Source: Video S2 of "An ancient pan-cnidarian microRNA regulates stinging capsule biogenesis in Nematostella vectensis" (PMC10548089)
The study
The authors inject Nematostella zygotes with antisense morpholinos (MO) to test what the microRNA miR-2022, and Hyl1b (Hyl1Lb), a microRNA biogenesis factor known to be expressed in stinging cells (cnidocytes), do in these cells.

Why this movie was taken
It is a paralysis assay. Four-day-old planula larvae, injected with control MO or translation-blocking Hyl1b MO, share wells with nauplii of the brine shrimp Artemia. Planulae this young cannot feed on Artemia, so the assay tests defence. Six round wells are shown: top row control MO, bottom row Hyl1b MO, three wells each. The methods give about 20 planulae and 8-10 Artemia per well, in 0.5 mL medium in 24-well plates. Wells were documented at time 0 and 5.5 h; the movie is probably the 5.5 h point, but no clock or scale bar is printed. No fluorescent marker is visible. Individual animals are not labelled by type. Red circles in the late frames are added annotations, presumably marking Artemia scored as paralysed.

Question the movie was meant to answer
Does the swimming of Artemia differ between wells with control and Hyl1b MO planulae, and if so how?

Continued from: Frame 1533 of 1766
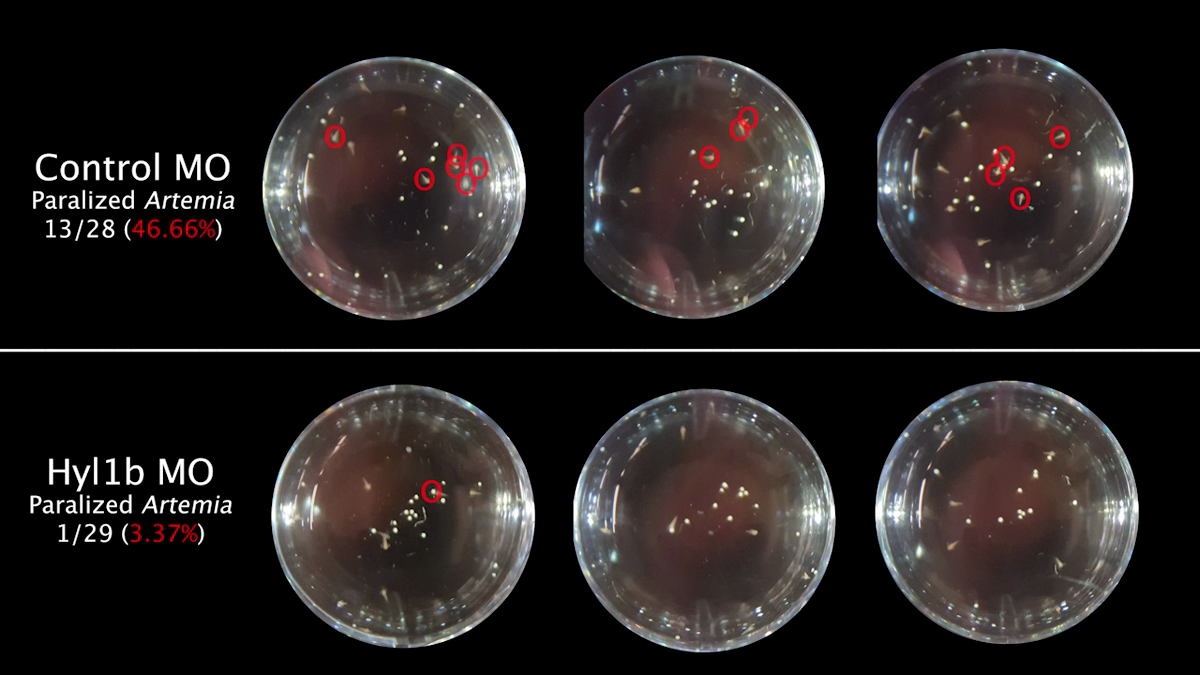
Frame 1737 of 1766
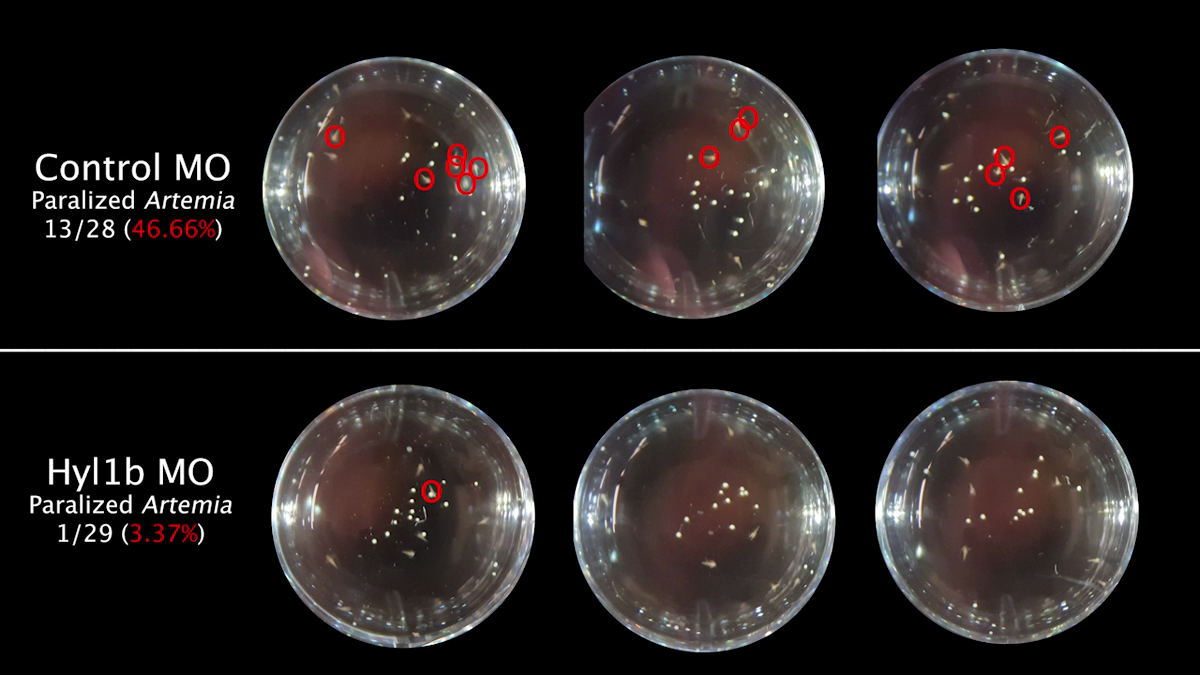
The nauplius held at the circled Hyl1b MO planula becomes still. With its front end anchored on the larva it swings its tail through roughly 100° and comes to lie over the planula, then barely changes. The swing could be its last strokes or the larva's cilia turning it; either fits capture by fired nematocysts, with venom probably silencing the muscles. So at least one knockdown larva apparently stings effectively. In the second knockdown well, the nauplius that overlapped a planula slides past it, turns and rows away, so a similar encounter can leave propulsion intact. Two others reach open water beyond the first well's cluster.

The circled control nauplii remain without effective propulsion while free neighbours show that muscle is still powerful here. In the first control well, a swimmer passes right over the circled animal near the upper wall and curves back round it, and the circled one does not follow. In the middle well, another uncircled nauplius hovers, then heads off steadily. Such pauses end, whereas the circled animals' immobility persists, as expected of venom paralysis.

Overall, Hyl1b loss fits weaker, not absent, defence by motile larvae. Whether it impairs capsule formation, discharge, venom or general development is not shown.

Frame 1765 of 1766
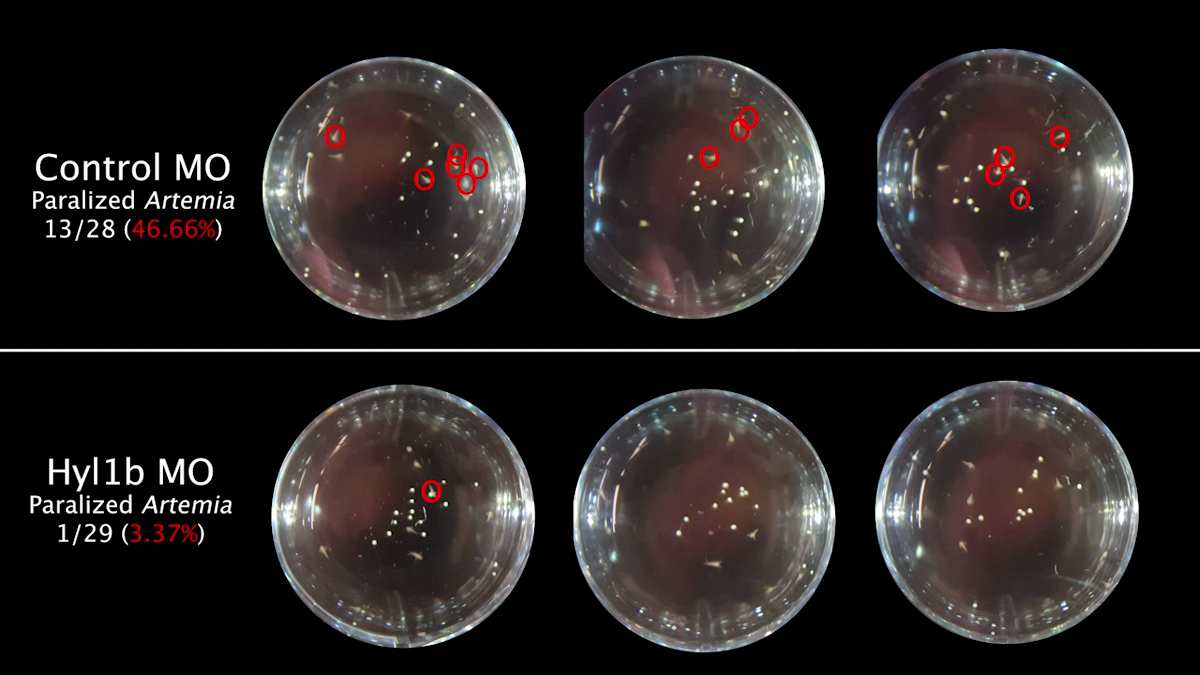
The two groups of nauplii end as they have behaved throughout: those with control MO planulae include many without effective propulsion, while most nauplii with Hyl1b MO planulae keep their antennal nerve and muscle working. In the first knockdown well, one rows away from the cluster toward the wall. In the second, the animal near the upper wall edges inward rather than stopping there. The 13 circled control nauplii again keep their places.

The lone circled pair with knockdown larvae also stays put: a nauplius lying over a planula, its narrow tail projecting clear of the larva and no longer swinging. This is the animal that rowed in and was caught, so the authors' single knockdown score is supported as an apparent capture. A rare effective sting would mean that knockdown weakens defence without abolishing it, as expected if Hyl1b is only partly depleted or only some cnidocytes fail.

The movie thus supports poorer paralysis after Hyl1b knockdown, probably through impaired cnidocytes. It shows no discharge, capsules or venom, and cannot exclude a general developmental delay.

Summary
Nematostella planulae carry cnidocytes, whose nematocysts discharge on contact and can deliver venom. Artemia nauplii row with their antennae, so lost propulsion reports neuromuscular failure. A title card places the scene 5.5 h into co-culture. In earlier work 4-day planulae disabled nauplii within minutes and left nematocysts in their cuticle [PMC5832418], so most stings here probably preceded filming.

Frames 145–561 are a held picture of the starting moment and say nothing about paralysis. In frames 580–751, nauplii row in all three Hyl1b MO wells; two enter the first well's planula cluster and leave again. In the control wells, 13 circled nauplii keep their places while neighbours swim, though one slowly turns and a touching pair shifts slightly. One planula slides away from a circled nauplius that stays still. Near frame 700 a rowing nauplius meets the circled Hyl1b MO planula, is held, pivots by roughly 100° and then stays still.

After the slow-motion card, frames 904–1765 replay the same footage at one fifth of the speed and add no new trial. Planulae glide on their cilia in both groups at similar speeds.

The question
Yes, swimming differs, and the movie answers this fairly clearly. Many nauplii with control planulae lack propulsion, while nearly all those with Hyl1b MO planulae keep rowing, even after apparent touch. The 13 control circles match the printed 13/28. The single Hyl1b MO circle marks the apparent capture, best seen at 1465–1681. I could not verify every animal or the totals; one control circle encloses a blurred pale oval, and one uncircled nauplius beside the second Hyl1b MO cluster turns on the spot without travelling. Its visible movement is much stronger than that of most circled controls.

The cause is only partly answered. Weaker stinging fits, but the movie cannot separate failed discharge, poor venom or general developmental delay. Hyl1Lb is reported to be specific to stinging cells [PMC9098223], which favours a cnidocyte defect. This movie does not test miR-2022; the companion movie prints 20/30 paralysed with controls and 3/29 with miR-2022 MO, a similar drop.

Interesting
First, two Hyl1b MO encounters begin alike and end differently. In the first well the nauplius is caught; in the second, at about 697–719, a nauplius overlaps a planula, slides past and rows off. I am fairly confident of both outcomes, less so that bodies touched in both. Discharge needs touch together with prey chemicals [PMC7250568], so too few mature capsules, poor sensing or chance could decide. High-speed microscopy of single touches, with counts of mature and discharged capsules, would tell.

Second, control nauplii stay paralysed after the planula leaves or lie far from any, so tethering is not required. Their stinging history is unseen. Continuous filming from time 0, then transfer to clean water, would show onset and recovery.

Third, many planulae sit almost still in loose clusters while others swim in circles, in both groups. Clustering could concentrate defence, or merely reflect light, water flow or the dish's shape; I am unsure which. Comparing clusters with and without Artemia under uniform light, and scoring paralysis at different planula densities, would test this. Stage-matched larvae and Hyl1b rescue would test for delay.

